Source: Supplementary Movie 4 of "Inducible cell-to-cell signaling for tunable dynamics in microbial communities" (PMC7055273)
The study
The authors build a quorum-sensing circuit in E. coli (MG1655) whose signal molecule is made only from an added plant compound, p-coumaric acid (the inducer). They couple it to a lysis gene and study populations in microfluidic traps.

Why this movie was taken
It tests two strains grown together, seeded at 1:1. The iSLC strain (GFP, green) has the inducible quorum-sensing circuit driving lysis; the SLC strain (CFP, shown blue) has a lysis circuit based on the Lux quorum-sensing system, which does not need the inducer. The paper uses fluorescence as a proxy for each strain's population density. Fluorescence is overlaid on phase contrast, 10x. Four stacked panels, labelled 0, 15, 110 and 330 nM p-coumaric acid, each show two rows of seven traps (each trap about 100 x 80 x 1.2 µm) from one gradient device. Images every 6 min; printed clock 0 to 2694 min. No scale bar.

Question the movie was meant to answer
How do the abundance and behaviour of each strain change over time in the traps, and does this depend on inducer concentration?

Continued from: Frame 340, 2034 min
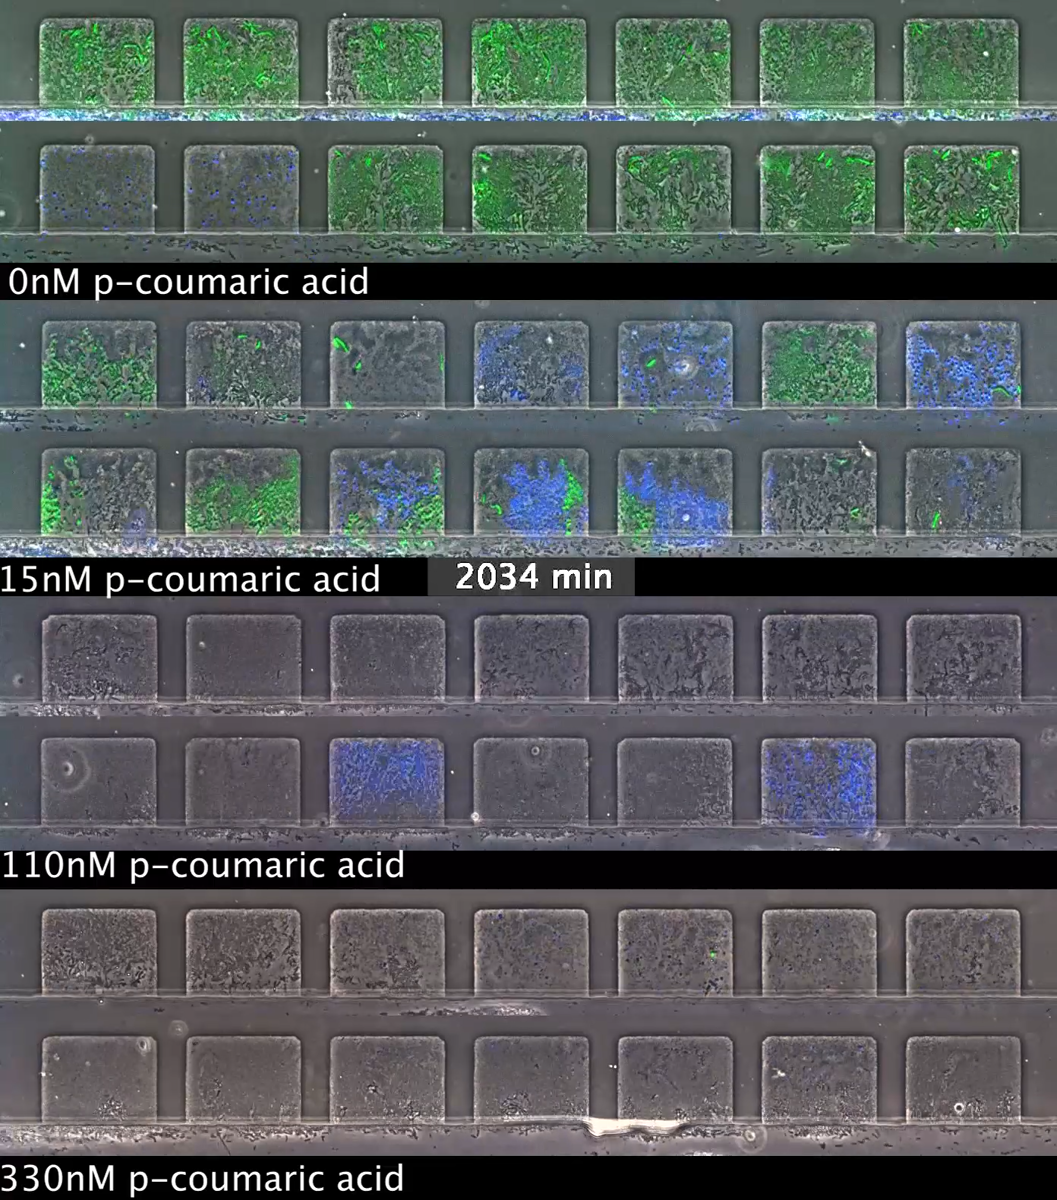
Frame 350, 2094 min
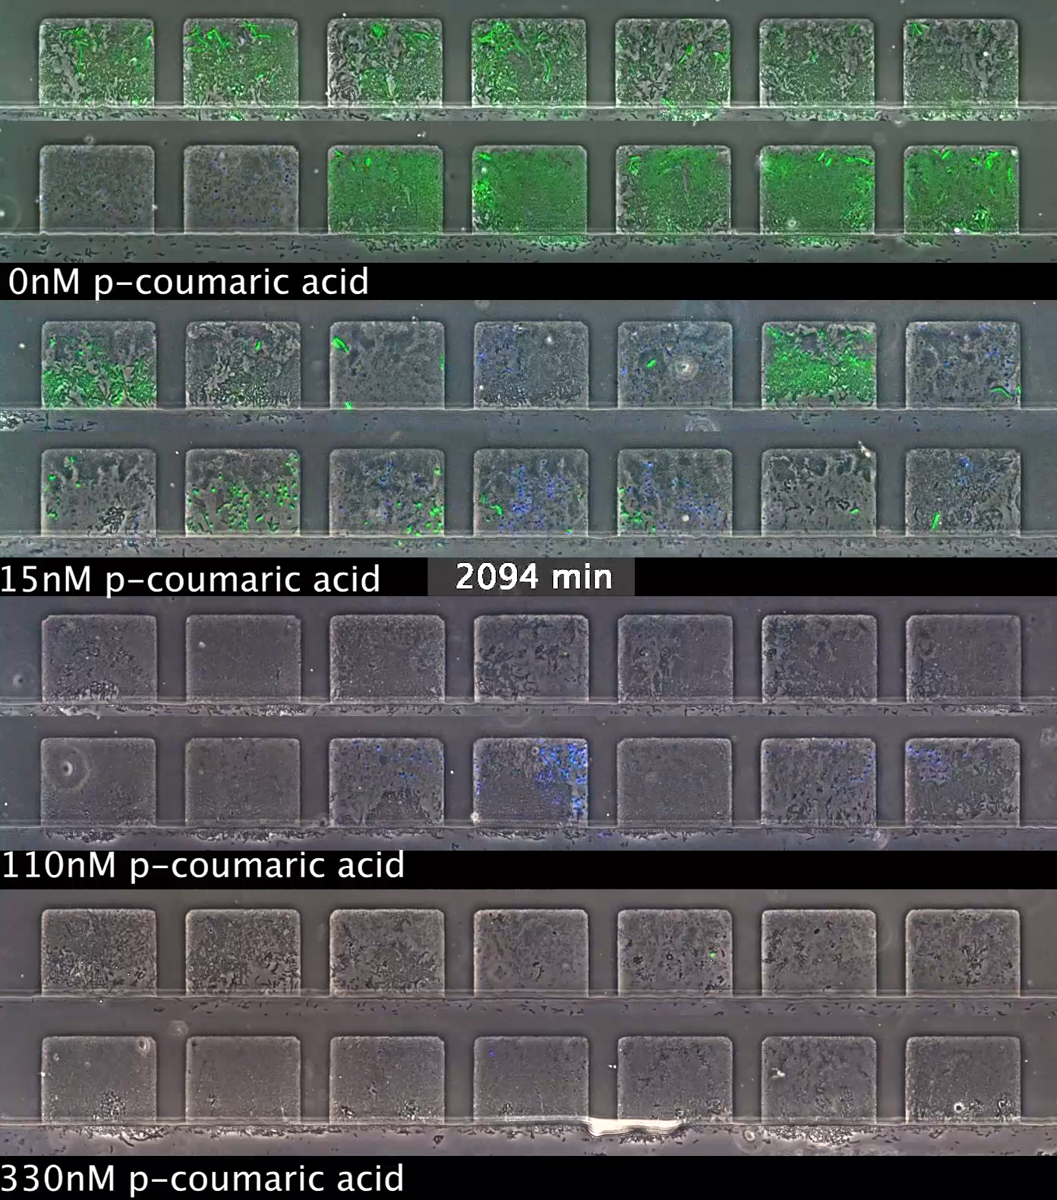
SLC's lysis at 0 nM gives opposite outcomes in the two iSLC rows. Beside the upper row, the CFP-positive channel empties by 2046 min and iSLC keeps thinning. The lower channel fires at 2046 min and largely clears by 2064 min, yet iSLC there closes its gaps and fills five traps. SLC signal in the channel is therefore not sufficient to lyse iSLC, although survivors of the earlier crash could be temporarily less responsive.

At 15 nM, the lower-row SLC zones break up and bordering iSLC dwindles with them. The sixth trap thins without a full CFP pulse, so the activation sequence did not visibly continue. Upstairs, one loosened iSLC population rebuilds into a dense band.

At 110 nM, SLC next fires in the end trap (from 2046 min) and the fourth (from 2064 min). The fourth activates on the side away from its earlier-firing neighbour, arguing against simple spread between them. Its smooth appearance beforehand suggests packed cells, so regrowth I called sparse at 330 nM may be underestimated.

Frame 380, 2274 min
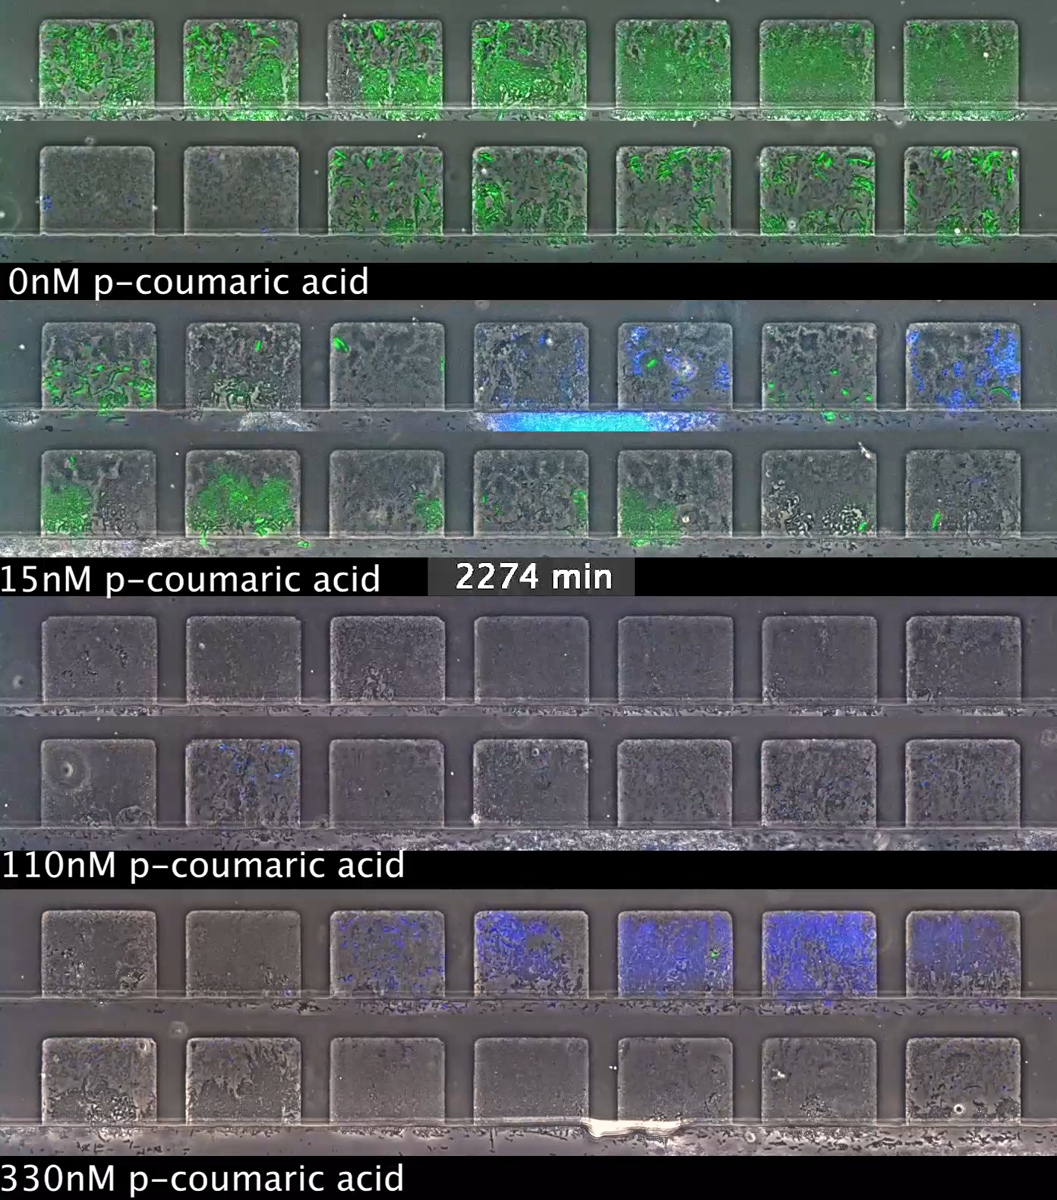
SLC at 330 nM has fired collectively again. The upper traps refill into smoother, packed lawns without visible CFP at 2244 min, yet five neighbours are CFP-positive by 2274 min, with gaps already in two. Lower-row traps at both ends fired earlier, around 2160–2220 min, so the rows remain independent. One GFP-bright rod has still founded no colony.

At 110 nM, SLC fires trap by trap. The lower end trap activates on its opposite side at 2154 min, about 100 min after its last pulse, so separate subpopulations can cycle within one trap.

At 15 nM, an upper-row iSLC band starts retreating by 2184 min, before CFP is visible at 2214 min, favouring self-lysis. Lower-row iSLC regrows meanwhile.

At 0 nM, upper-row iSLC refills, then four traps loosen by 2274 min. Lower-row iSLC breaks up from about 2190 min, as the packed channel beside it thins but before any CFP is visible, and both GFP-poor SLC traps stay essentially unfired, so their firing is not required. Leaky iSLC lysis gains support, though loosened packing or unseen intermixed SLC could contribute.

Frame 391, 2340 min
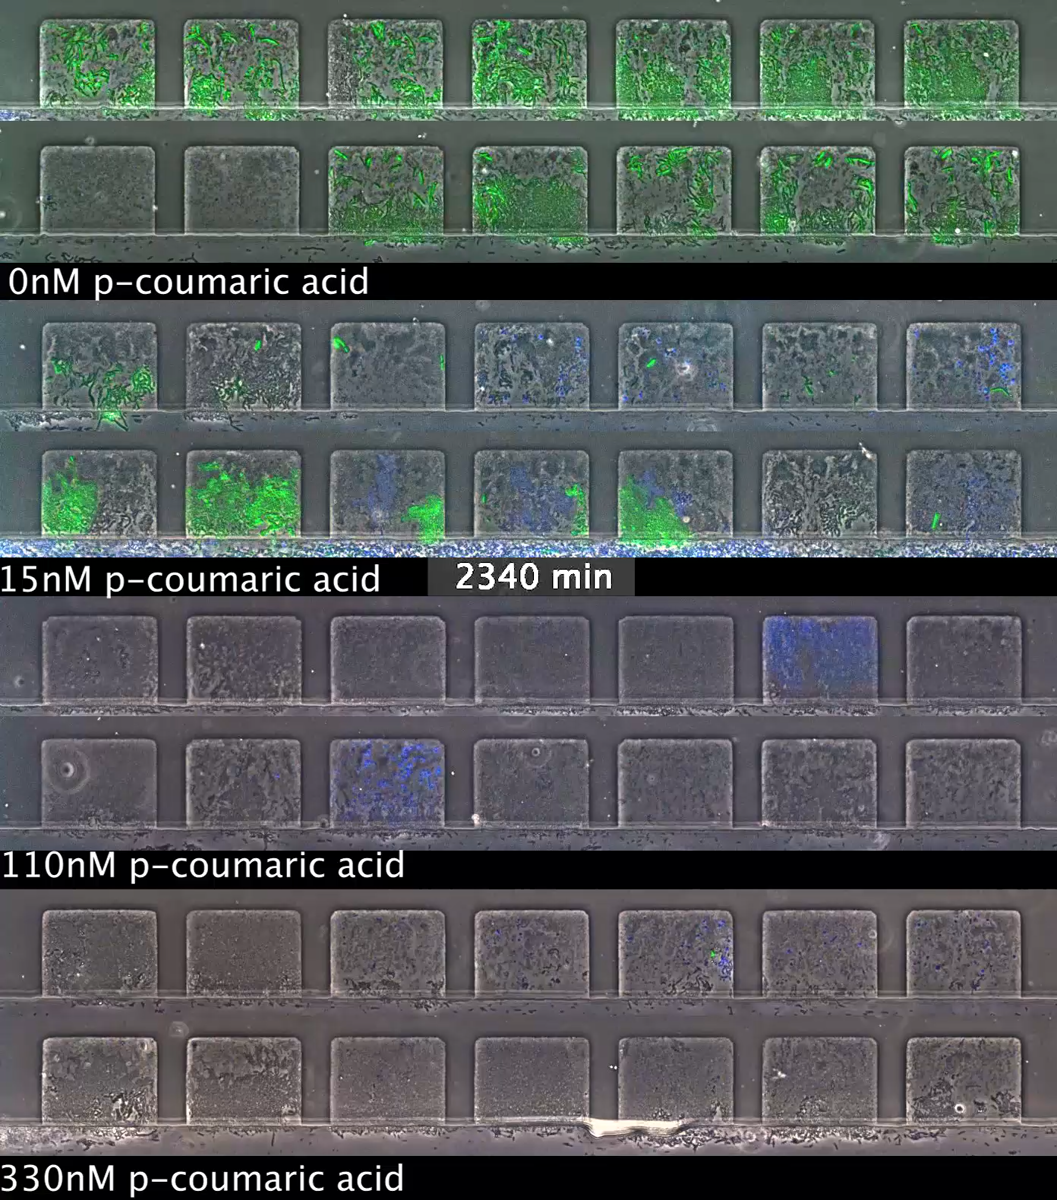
SLC and iSLC at 15 nM are again out of phase between rows. In the upper row, the SLC burst leaves CFP-positive remnants in the traps, and CFP-bright masses in the channel are gone by 2316 min, probably lysed and washed out. In the lower row, iSLC expands from the mouths until SLC switches on CFP in four traps and along the channel between 2328 and 2340 min, roughly 300 min after its last round. Such near-simultaneous activation fits signal shared through the channel better than the earlier stepwise order did; iSLC has not yet retreated.

At 330 nM, SLC lysis thins the CFP-positive lawns within about 12 min, then leaves remnants. At 110 nM, one lower trap fires by 2316 min and one upper trap by 2340 min while their neighbours stay dark, again favouring local control.

At 0 nM, gaps spread to all seven upper iSLC populations, yet channel CFP appears only at one end by 2340 min. Loosening therefore preceded visible SLC activation, weakening cross-activation as its trigger. One lower iSLC population meanwhile repacks.

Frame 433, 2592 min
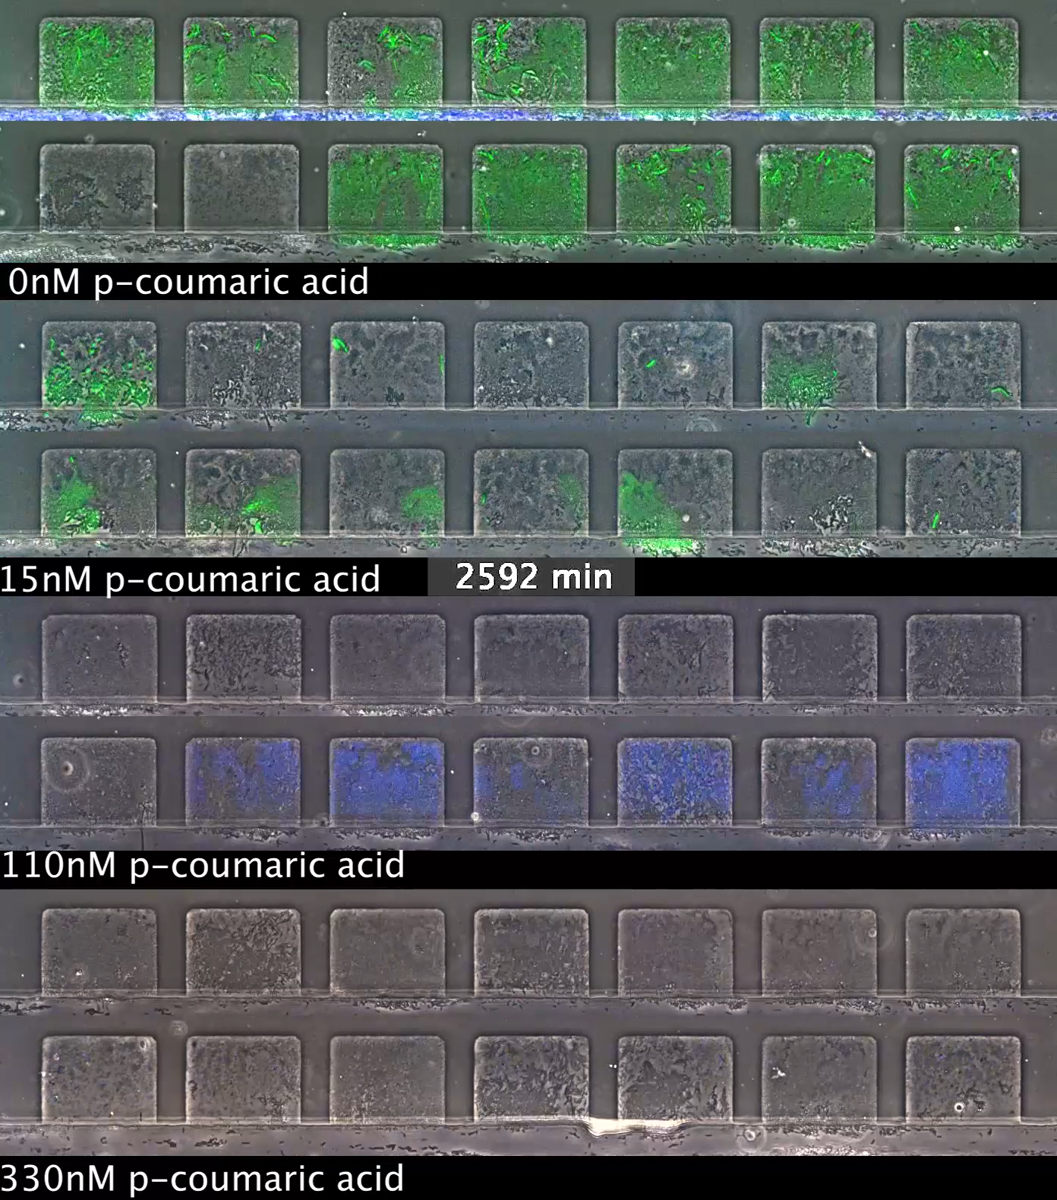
SLC at 110 nM has regained row-wide synchrony. Its lower traps fire separately around 2340–2382 min, and others upstairs by 2424 min, then dark cells rebuild. By 2592 min six lower traps are CFP-positive together, including traps that fired at different times last round, favouring shared signal over matched growth histories. At 330 nM, five lower traps are CFP-positive by 2466 min and thinned by 2508 min, while the last GFP-bright cell disappears upstairs.

At 15 nM, lower-row iSLC collapses with the SLC burst by 2382 min, then regrows near the mouths from about 2508 min, so survivors keep reseeding it. Upstairs, one dense iSLC population breaks up between 2550 and 2592 min without visible CFP, again favouring self-lysis.

At 0 nM, iSLC repacks in both rows. The lower row stays dense as one SLC trap fires at 2508 min and thins by 2550 min, weakening cross-activation. The upper channel has just turned CFP-positive beside largely packed iSLC, whose response is not yet visible.

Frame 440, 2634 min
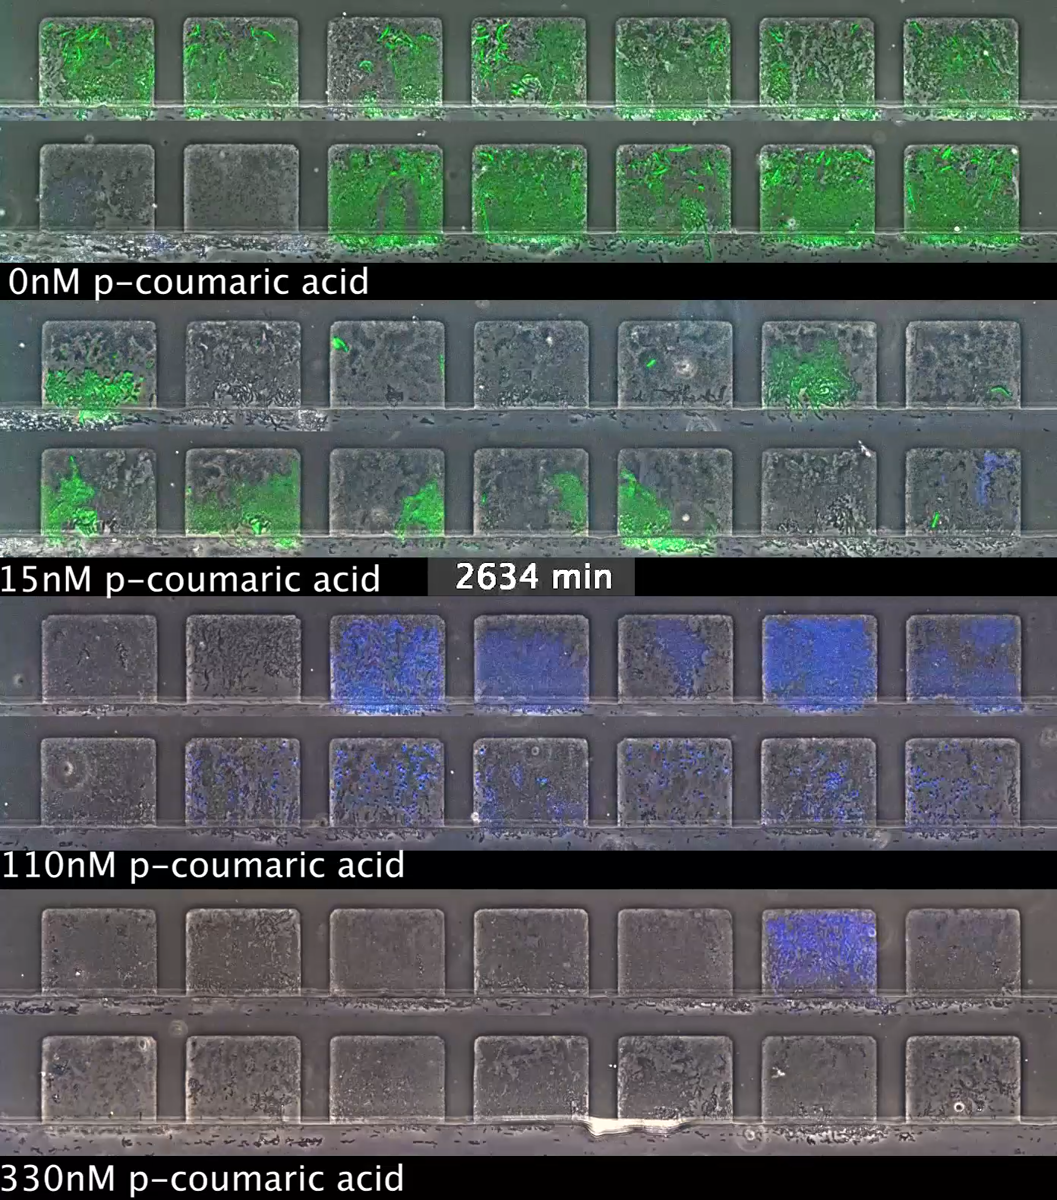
SLC at 110 nM fires one row after the other. CFP-positive lawns in the lower row break up by about 2604–2616 min and dwindle to remnants. CFP then rises upstairs from about 2616–2622 min, spreading to five traps by 2634 min, with gaps already opening in the third. The third and sixth traps brighten before those between them, so activation is not a simple trap-to-trap wave. At 330 nM one upper trap fires alone, again pointing to local control.

At 0 nM the upper channel's CFP-positive SLC is gone by about 2616 min, probably lysed and washed out, and gaps widen in the adjacent iSLC while lower-row iSLC stays dense. Some gaps were already there at 2592 min, so SLC signal or lost packing may amplify loosening without starting it.

At 15 nM iSLC survivors in the recently broken-up trap repack near its mouth, showing that lysis was incomplete. Most other iSLC patches expand, while SLC switches on CFP in one corner of the lower end trap.

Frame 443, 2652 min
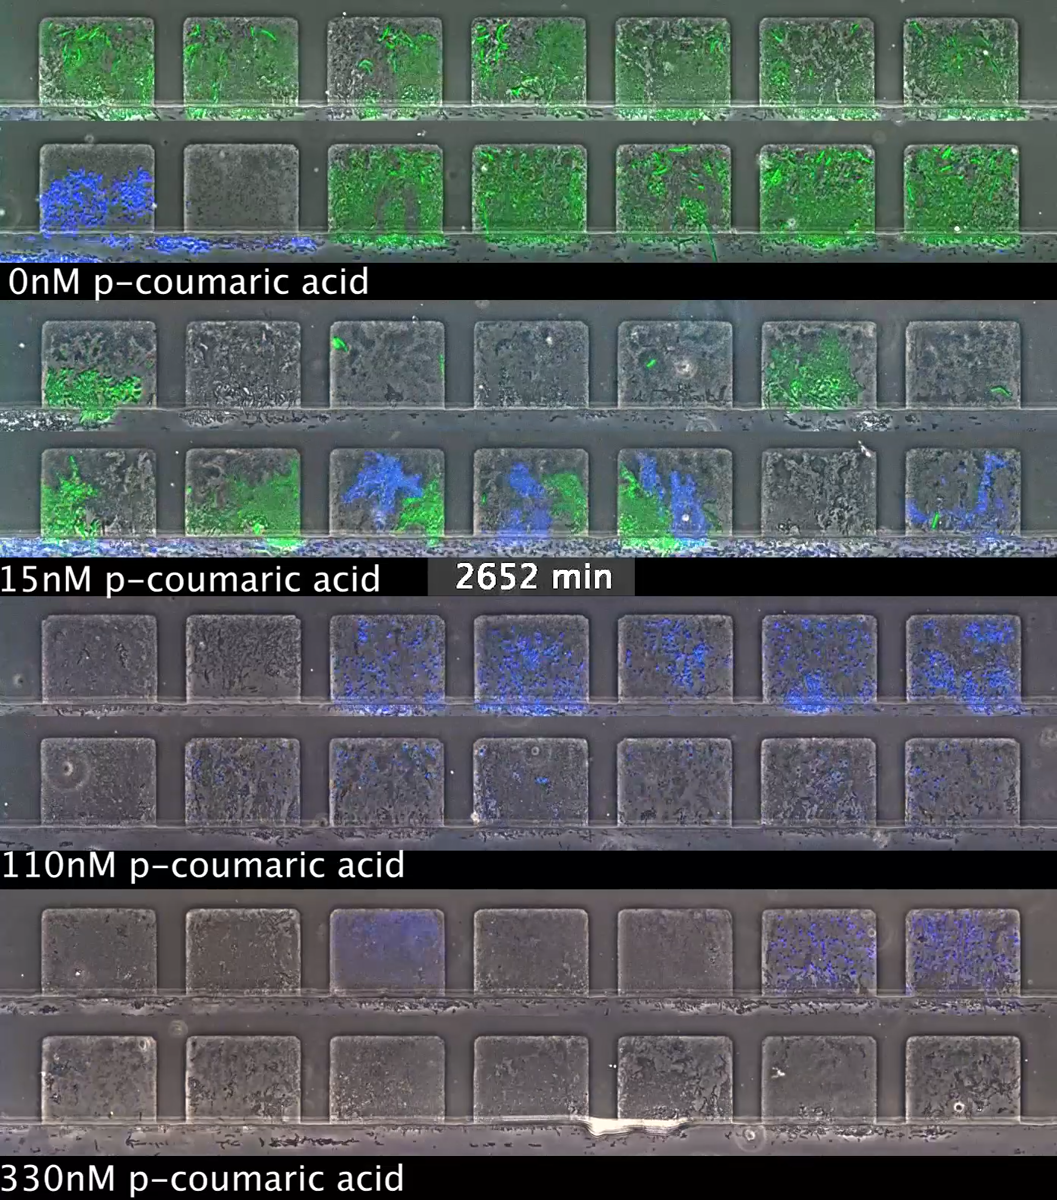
SLC is bursting at 110 nM while new rounds of activation begin in the other communities. In the 110 nM upper row, smooth CFP-positive lawns break into scattered bright cells or remnants within about 18 min. The third trap thins first and the fourth later, while the first two never light up.

At 330 nM, the trap I described as firing alone was only the first of at least three: its neighbour at the row end activates by 2640 min and is fragmenting by 2652 min, as the third trap switches on. Two traps between stay dark, so shared signal may bias timing, but local state still decides.

At 15 nM, SLC in three middle lower-row traps activates almost together between 2640 and 2652 min as the channel gains CFP, roughly 310 min after the last round. Bordering iSLC has not yet retreated, so SLC activation does not immediately lyse it.

At 0 nM, one lower SLC trap and the nearby channel fire from 2640 min. iSLC downrow shows slight loosening, too early to attribute.

